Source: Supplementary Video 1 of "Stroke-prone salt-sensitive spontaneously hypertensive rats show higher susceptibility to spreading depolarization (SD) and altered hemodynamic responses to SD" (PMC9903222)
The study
The authors compare spreading depolarization (SD, a wave of near-breakdown of ion balance in grey matter) and the blood flow response to it in anaesthetised, ventilated male stroke-prone spontaneously hypertensive rats (SHRsp) and Wistar-Kyoto controls, 12-14 weeks old, on regular or high-salt Japanese diet.

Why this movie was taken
It belongs to series 2; the text links it to a recording from an SHRsp on Japanese diet. Artificial cerebrospinal fluid with the nitric oxide synthase inhibitor L-NNA and raised potassium (35 mM) is applied to the cortex to provoke SDs. Bottom: laser speckle contrast (LASCA) perfusion map of the closed cranial window over parietal cortex (craniotomy 4 x 5 mm, dura removed); colour bar 0 (dark blue, low) to 340 (red, high). A labelled Ag/AgCl electrode enters from the left. Circles are regions of interest (0.2 mm²): 1 caudal, 2 rostral. Top: regional cerebral blood flow (rCBF, %) in ROI 1 (blue) and ROI 2 (red) against clock time (ticks 14:00-14:30). Stated LASCA sampling 0.5 Hz, 20 µm resolution; no scale bar.

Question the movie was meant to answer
How, if at all, does cortical perfusion change over time and across the window under this treatment?

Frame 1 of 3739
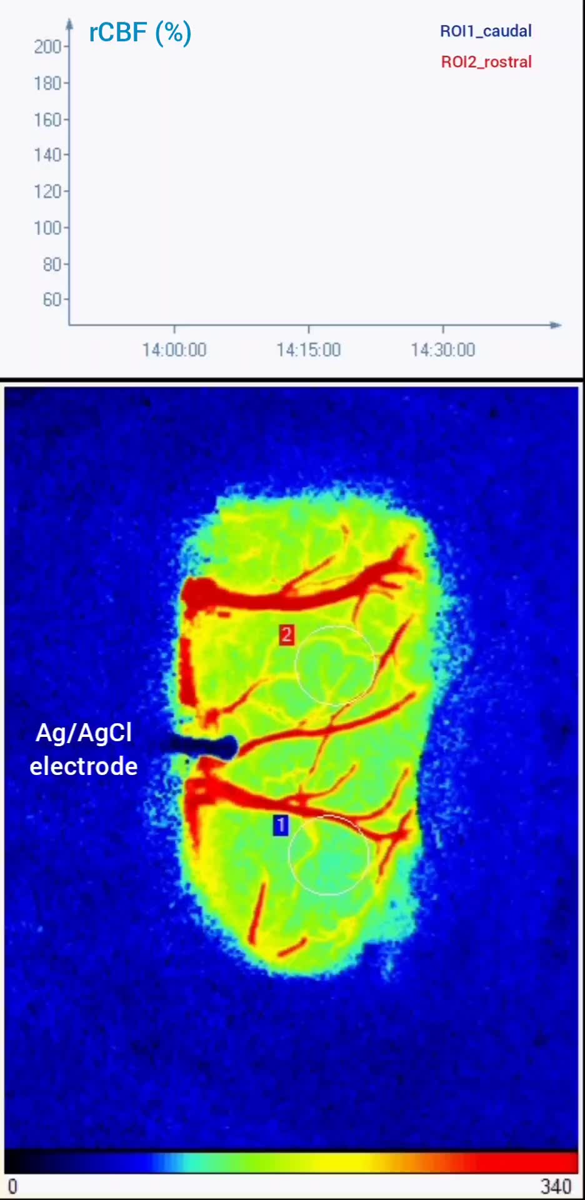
The cortex under this window is a neurovascular unit at work: pial arteries feed penetrating arterioles and capillaries, veins drain the tissue, and neurons, astrocytes and endothelium jointly set vessel tone. Laser speckle reads moving red cells near the surface, so the large pial vessels stand out at the top of the scale. They branch across the window, but flow speed alone does not separate arteries from veins. The parenchyma between them has an even, intermediate signal from its microvessels, slightly lower in the caudal region of interest than in the rostral one. The surrounding low values come from beyond the exposed cortex and say little about perfusion there.

Raised potassium depolarizes neurons and glia and can ignite spreading depolarization. In healthy cortex the wave usually evokes hyperaemia, because vasodilators outweigh constrictors. Blocking nitric oxide synthase with L-NNA removes a tonic, permissive dilator, and high potassium favours smooth muscle contraction, so the same wave may instead constrict arterioles and starve tissue that needs energy to restart its ion pumps.

For now the cortex is perfused throughout the window, with no low-flow patch or front. The flow traces are still empty, so this frame cannot show whether the drug solution is already acting on tone.

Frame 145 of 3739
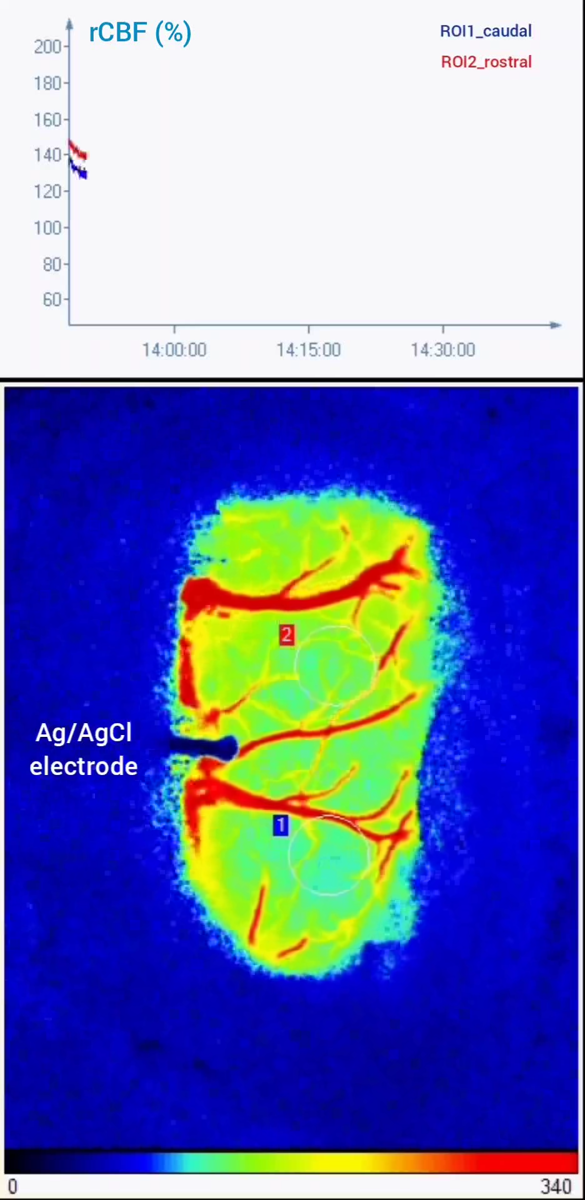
Cortical perfusion is easing down slowly, most in the centre of the window, which points to a gradual local rise in arteriolar tone or the fading of an earlier dilation there. Over roughly two minutes by the movie's clock, starting near 13:48, the rostral region falls from about 147% to 139% and the caudal region from about 137% to 129%. The two traces run in parallel, and both flatten slightly toward the end. The microvascular signal drops by about a tenth in the parenchyma caudal to the middle pial vessel, but by only 1-3% along both flanks. The large trunks stay at the top of the scale, where a modest change would be hidden.

A loss of about 6% in the two regions is far from ischaemia, although the movie does not show what period the 100% mark refers to. No front crosses the cortex, so these frames show no flow signature of a spreading depolarization. The elevated start could be the tail of an earlier hyperaemia, with L-NNA and potassium perhaps adding constriction. A fall in blood pressure could contribute, but would not easily spare the flanks.

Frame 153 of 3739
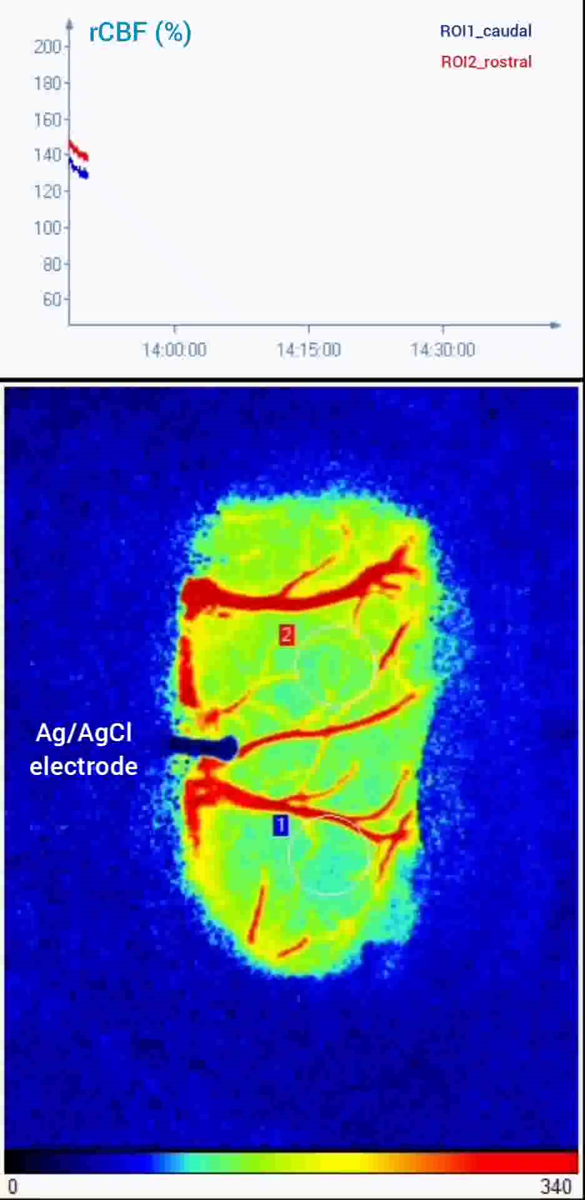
Cortical perfusion did not change measurably over this interval, which is only several seconds on the movie's clock. The rostral region stays near 138-139% and the caudal region near 129%, their gap of about ten points is preserved, and the microvascular bed between the pial vessels keeps the same pattern; its slightly smoother look is no larger than frame-to-frame variation.

The steadiness still says something about timing. Spreading depolarization typically travels a few millimetres per minute, so its flow response would only begin to cross a window this size in such a short time, and no front or local low-flow patch has appeared at any edge. Arteriolar tone is therefore probably still drifting slowly, or settling, across the whole field. The interval is too short to tell whether the earlier decline has stopped, or whether L-NNA and potassium are contributing to it.

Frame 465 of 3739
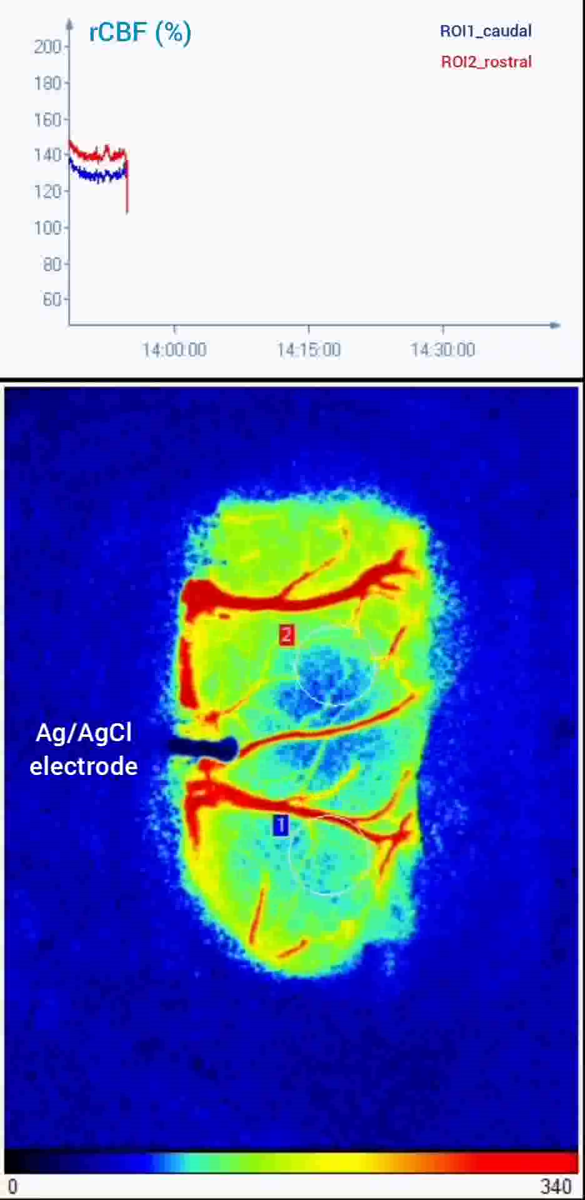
The cortex abruptly loses microvascular perfusion in the centre of the window, probably because arterioles are constricting in response to a spreading depolarization. For about four minutes flow held a plateau, near 140% rostrally and 129% caudally with small fluctuations, so the early decline had settled. Near 13:55 the rostral region then plunges to about 108% almost vertically. Low flow first appears in a small patch at the caudal edge of the rostral region, then within seconds spans the parenchyma on both sides of the middle pial vessel, while the caudal region shows only scattered low spots and its trace has barely begun to change.

The rostral and outer cortex stays well perfused, which argues against a fall in blood pressure. The deficit appears within the window and grows outward from its first patch, suggesting a local origin. With nitric oxide synthesis blocked and potassium raised, depolarizing tissue releases more potassium, which can tip arterioles towards constriction: an inverse response. Without the electrode's DC trace, depolarization remains an inference. The rostral region has lost about a quarter of its plateau flow so far, which alone does not prove ischaemia.

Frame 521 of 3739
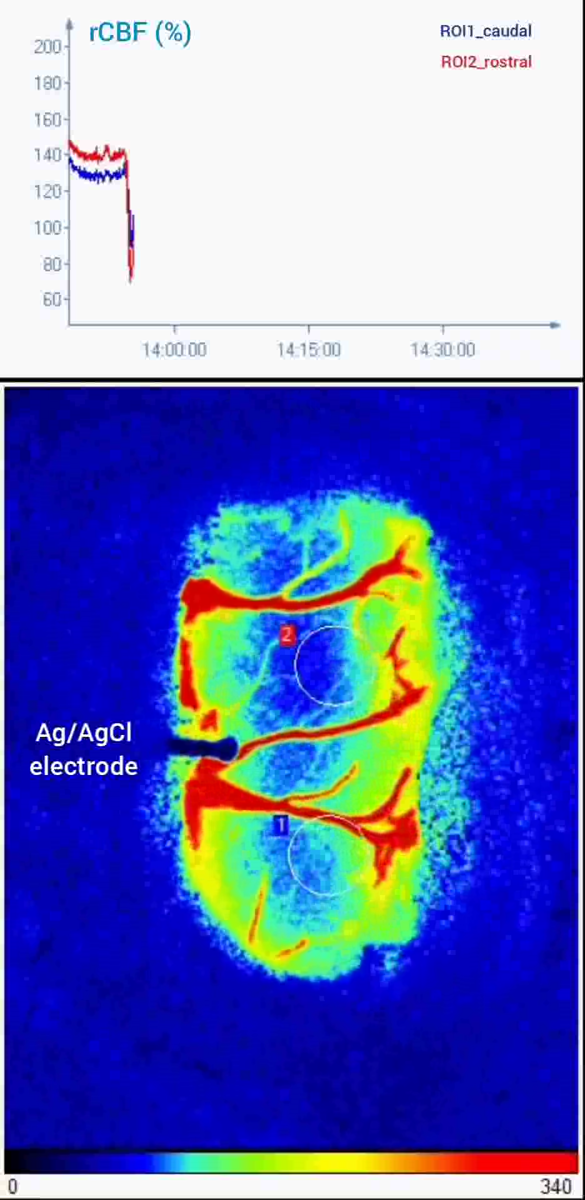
The constriction has spread outward as a wave, and the cortex is already beginning to reperfuse. The low-flow zone first filled the parenchyma around the middle pial vessel, then reached the caudal region and the most rostral strip. The rostral region bottomed near 70% and the caudal one near 90%, about half and two thirds of their plateau. The true loss is probably larger, since even unperfused surroundings give some speckle signal. The caudal region's fall lagged the rostral one by about 10 s. The front moved out from its starting patch at roughly 2-3 mm/min, scaled from the stated region or window size. This suits spreading depolarization (2-9 mm/min in other work, PMC5602748) and supports inverse coupling over a fall in blood pressure.

The wave is not uniform: the margin on the electrode side lost about a third of its flow rostrally but only about a tenth caudally. Recovery began on the opposite side, where pial branches show a stronger, wider signal and the caudal flank already exceeds its plateau, and it advances inward; the caudal region is back near 107%, the rostral near 88%. Arterioles there are probably dilating as potassium is cleared and metabolic vasodilators take over. The centre, constricted first, lags, perhaps because its depolarization lasts longer or local potassium is higher.

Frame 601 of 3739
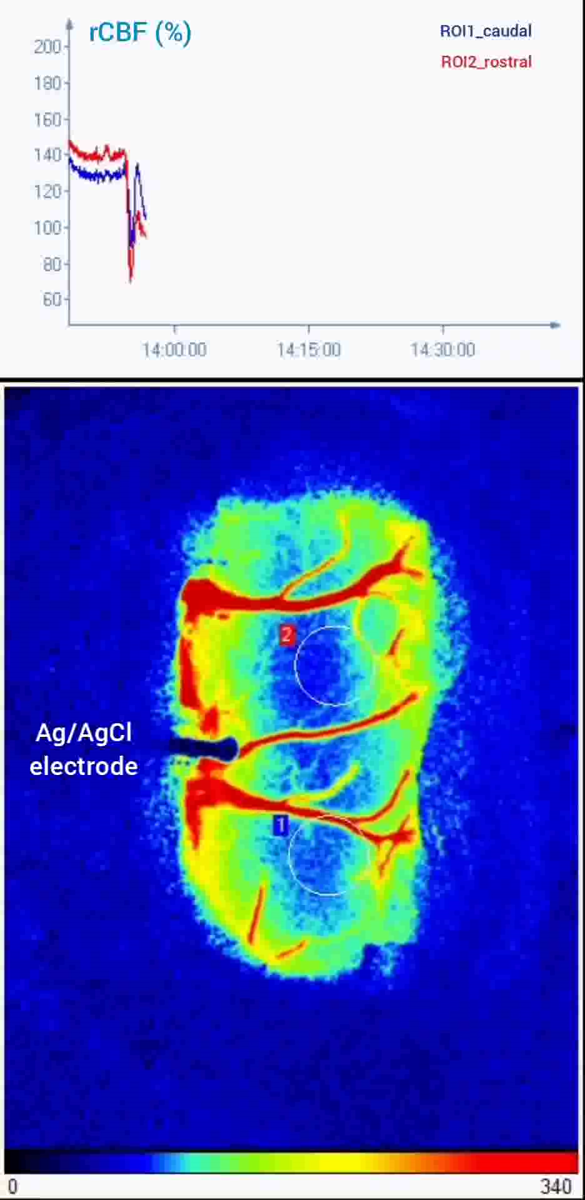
The cortex could not hold its reperfusion: a brief hyperaemic rebound, strongest along the flanks, has given way to a second, slower loss of flow. Within roughly a minute, the caudal region climbed to about 135%, just above its earlier plateau, then fell to about 104%. The rostral region, more deeply constricted, reached only about 108%, still a quarter below its plateau, before slipping to about 95%.

During the rebound, flow rose to about 50% above plateau in the caudal flank opposite the electrode and about 25% above it in the caudal margin on the electrode side. The pial branches brightened and broadened there, then thinned, as their dilation or inflow faded. Low flow is re-forming along the centre of the window, while the flanks and rostral margin stay better perfused. Both regions decline nearly together with no clear travelling front, so this looks less like a second wave than arteriolar tone returning as dilator metabolites clear, with nitric oxide still blocked and potassium high. Post-depolarization oligaemia, persistent depolarization in the core or a brief pressure rise and fall could contribute; flow alone cannot separate them.

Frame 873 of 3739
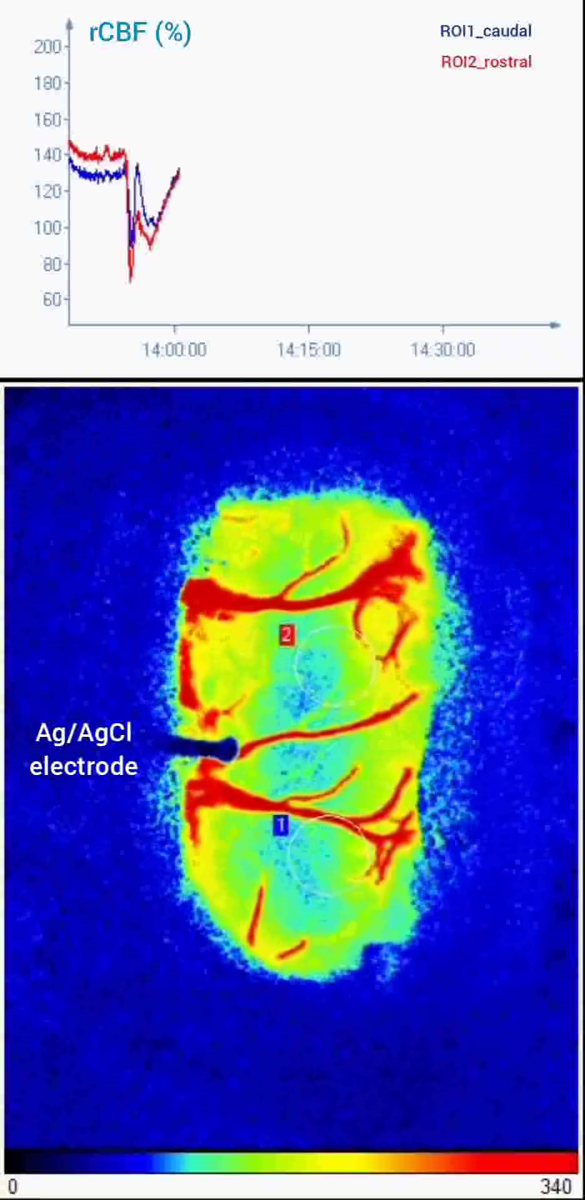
The cortex is now reperfusing in a slow, sustained way, as arterioles relax and flow refills the tissue from its better-supplied flanks. The second decline ended within the first minute or so, at about 88% rostrally and 100% caudally. Both regions then climbed almost linearly for about three minutes to roughly 130%. The low-flow core shrank inward to a faint central band, while pial branches opposite the electrode strengthened and fine side branches became visible, consistent with greater inflow.

The caudal region is back at its earlier plateau, but the rostral one, constricted more deeply, remains below its 140% and has lost its lead. Recovery is also incomplete outside the two regions: tissue between the middle and caudal pial vessels is still about a fifth below its plateau, while the flank opposite the electrode runs about 10-25% above its own. Potassium clearance and repolarization probably let arterioles relax even with nitric oxide synthesis blocked, though residual constriction or oligaemia persists in the central band. The near-parallel rise of the two regions could include a pressure increase, but that would not explain the band. No new front is visible.

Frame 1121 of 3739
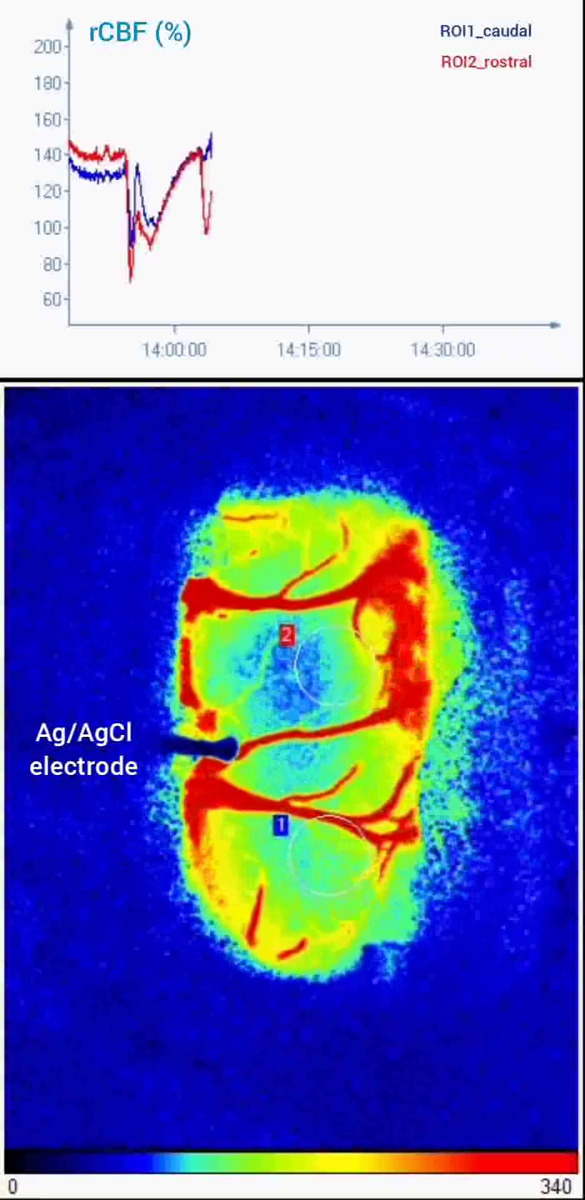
The cortex has probably undergone a second spreading depolarization, again constricting its core but this time with strong hyperaemia at two flanks. Recovery first continued until both regions reached about 143% near 14:03, though the central band between the pial vessels stayed below its plateau. The rostral region then plunged to about 97% within about 40 seconds. Low flow appeared almost together in the rostral parenchyma and in caudal tissue on the electrode side, then swept from the rostral core toward the electrode-side margin, which is among the last to lose flow. The rostral region has since rebounded to about 120%.

The caudal region lies outside these low-flow areas: it dipped only slightly and then rose to about 150%, so a systemic pressure change cannot explain the pattern. Reperfusion enters from the side opposite the electrode rostrally, where pial vessels and surrounding tissue now show intense flow, and also through the caudal electrode-side tissue that had just constricted; the rostral core still lags. The shallower deficit suggests that the balance between constriction and dilation varies locally, perhaps with drug penetration, potassium load or vascular supply. The signal also rises just beyond the window edge, perhaps because less-exposed cortex there dilates. Part of the caudal cortex was clearly involved, but without the DC trace it is uncertain whether depolarization has reached the caudal region itself.

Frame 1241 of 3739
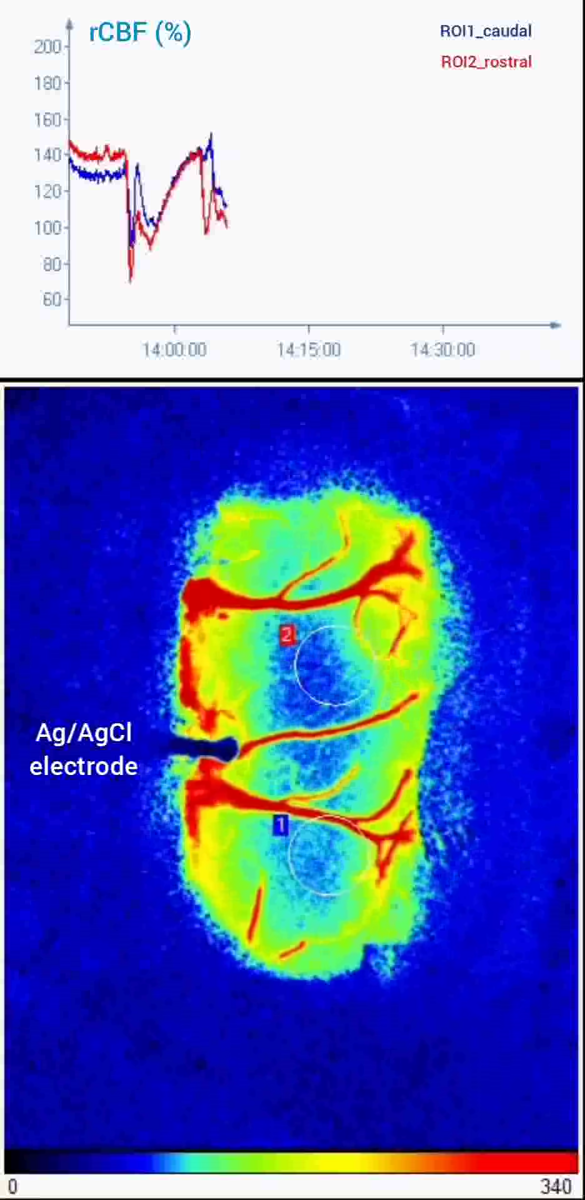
The cortex is losing its second rebound, as a new front of constriction enters caudal tissue that had been spared. Over a little under two minutes, the caudal region drops abruptly from about 150% to 120%, then drifts to about 112%. Low flow first appears at the edge of the caudal region facing the flank opposite the electrode, then sweeps across the region and into the most caudal cortex within about half a minute. The rostral strip loses flow over the same period, and the rostral region, after recovering to roughly 125%, slides unevenly to about 100%. The deficit then settles along a central band crossing all three territories between the pial vessels.

The caudal flank opposite the electrode dips briefly and then becomes hyperaemic, while the more rostral flank, already intense, fades. This staggered sequence of constriction followed by flank hyperaemia suits late arrival of the second depolarization caudally, perhaps by an indirect route, although a separate wave cannot be excluded. The slow rostral slide has no front and looks more like renewed tone as dilator signals wane, with nitric oxide synthase blocked and potassium high. A pressure drop might contribute, but cannot explain the moving boundary. Compared with the first plateau, the rostral region is now nearly 30% lower and the caudal one just over 10%.

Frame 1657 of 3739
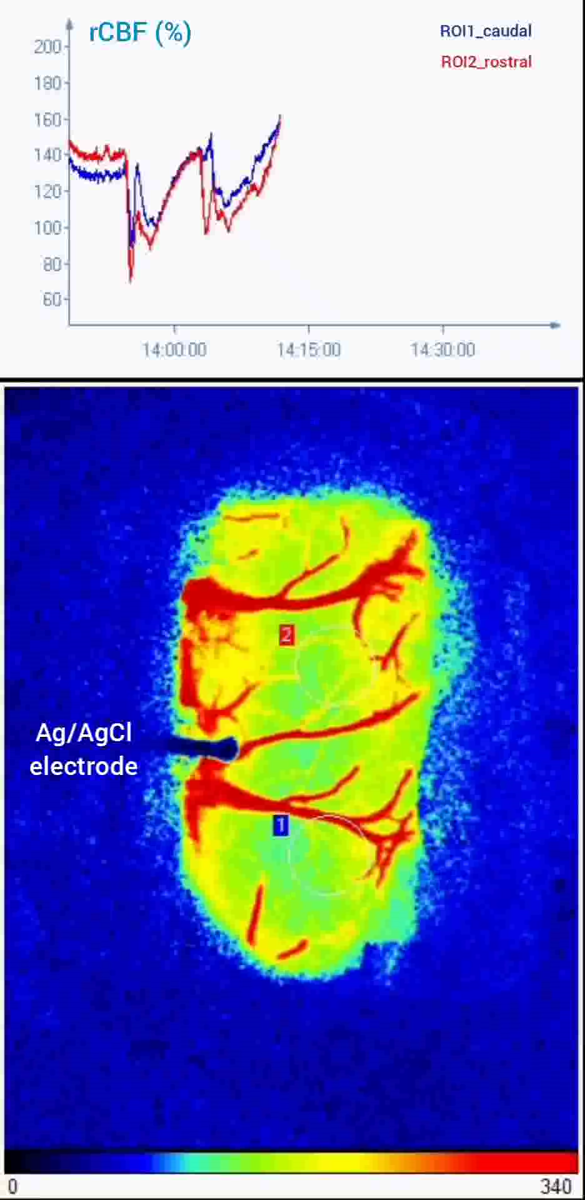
The cortex reopens its microcirculation over about six minutes, interrupted by a third, smaller travelling constriction on the electrode side. Near 14:08 low flow appears in caudal tissue beside the electrode-side margin, runs past the electrode and moves rostrally along that margin over about a minute and a half. Flow falls by about a fifth as it passes. The caudal tissue behind it turns hyperaemic, about a fifth above its earlier level, and the caudal region steps up by about 10 points; the rostral region only pauses or dips by a few. This is probably another spreading depolarization, limited in extent and with a milder inverse response. Its pace, roughly 1-2 mm/min, is at or below the slow end of other work (2-9 mm/min, PMC5602748).

Elsewhere constriction keeps releasing. The caudal region rises overall from about 112% to 157% and the rostral one from about 100% to 162%, both above the plateau before the first wave. The central low-flow band shrinks inward, and a core around the rostral region holds out until flow there climbs by about 40 points in the last two minutes. Fine pial branches emerge beside the electrode, consistent with greater inflow. The staggered timing argues for local relaxation through repolarization and potassium clearance, though a late pressure rise may add to it.

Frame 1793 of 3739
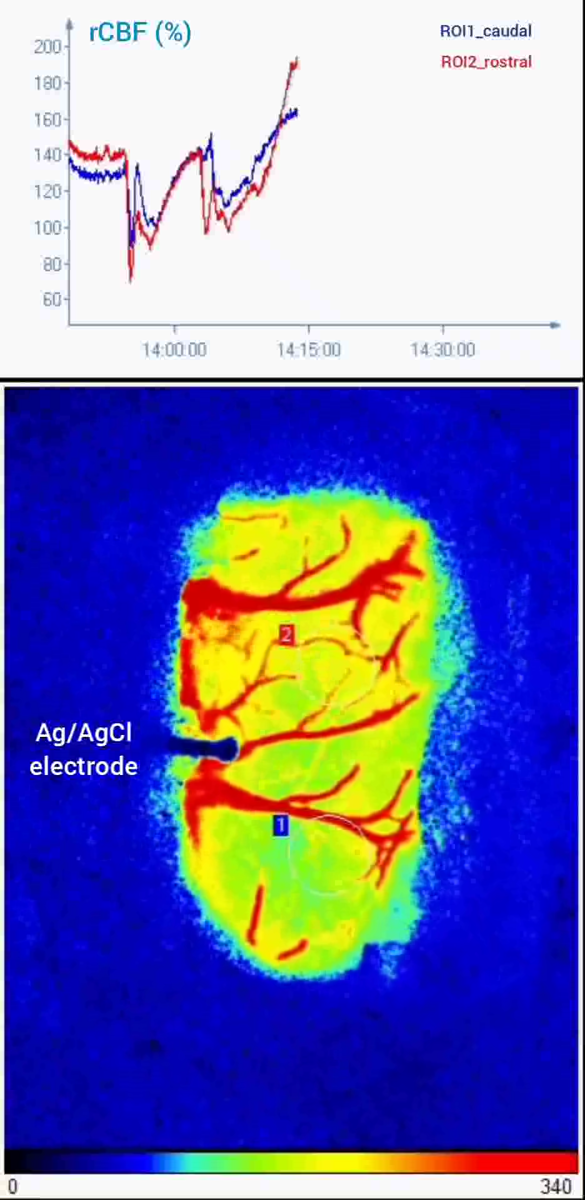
The rostral cortex is dilating well beyond its earlier plateau, while the caudal cortex gains little. Over about two minutes the rostral region climbs from about 162% to 192%, and the caudal one only from about 157% to 164%. Most of the rise comes early, and both traces then flatten. The last rostral low-flow core fills in from its edges, and fine pial vessels light up across it, joining into an arcade between the electrode side and the opposite flank. They are probably arterioles carrying more inflow, though speckle cannot exclude venules.

Rostral tissue that constricted deeply now overshoots most, by about 35-40% of its first plateau, which suggests a local reactive hyperaemia: lingering dilators such as adenosine, prostanoids or moderately raised potassium could outweigh the constriction even with nitric oxide synthase blocked. Depth of constriction is not the whole story, because tissue between the middle and caudal pial vessels lost just as much flow in the first wave but is only slightly above its plateau. The widening rostral-caudal difference, with the flanks nearly unchanged, makes a pressure rise insufficient alone, though it may contribute. No new travelling front appears in these two minutes.

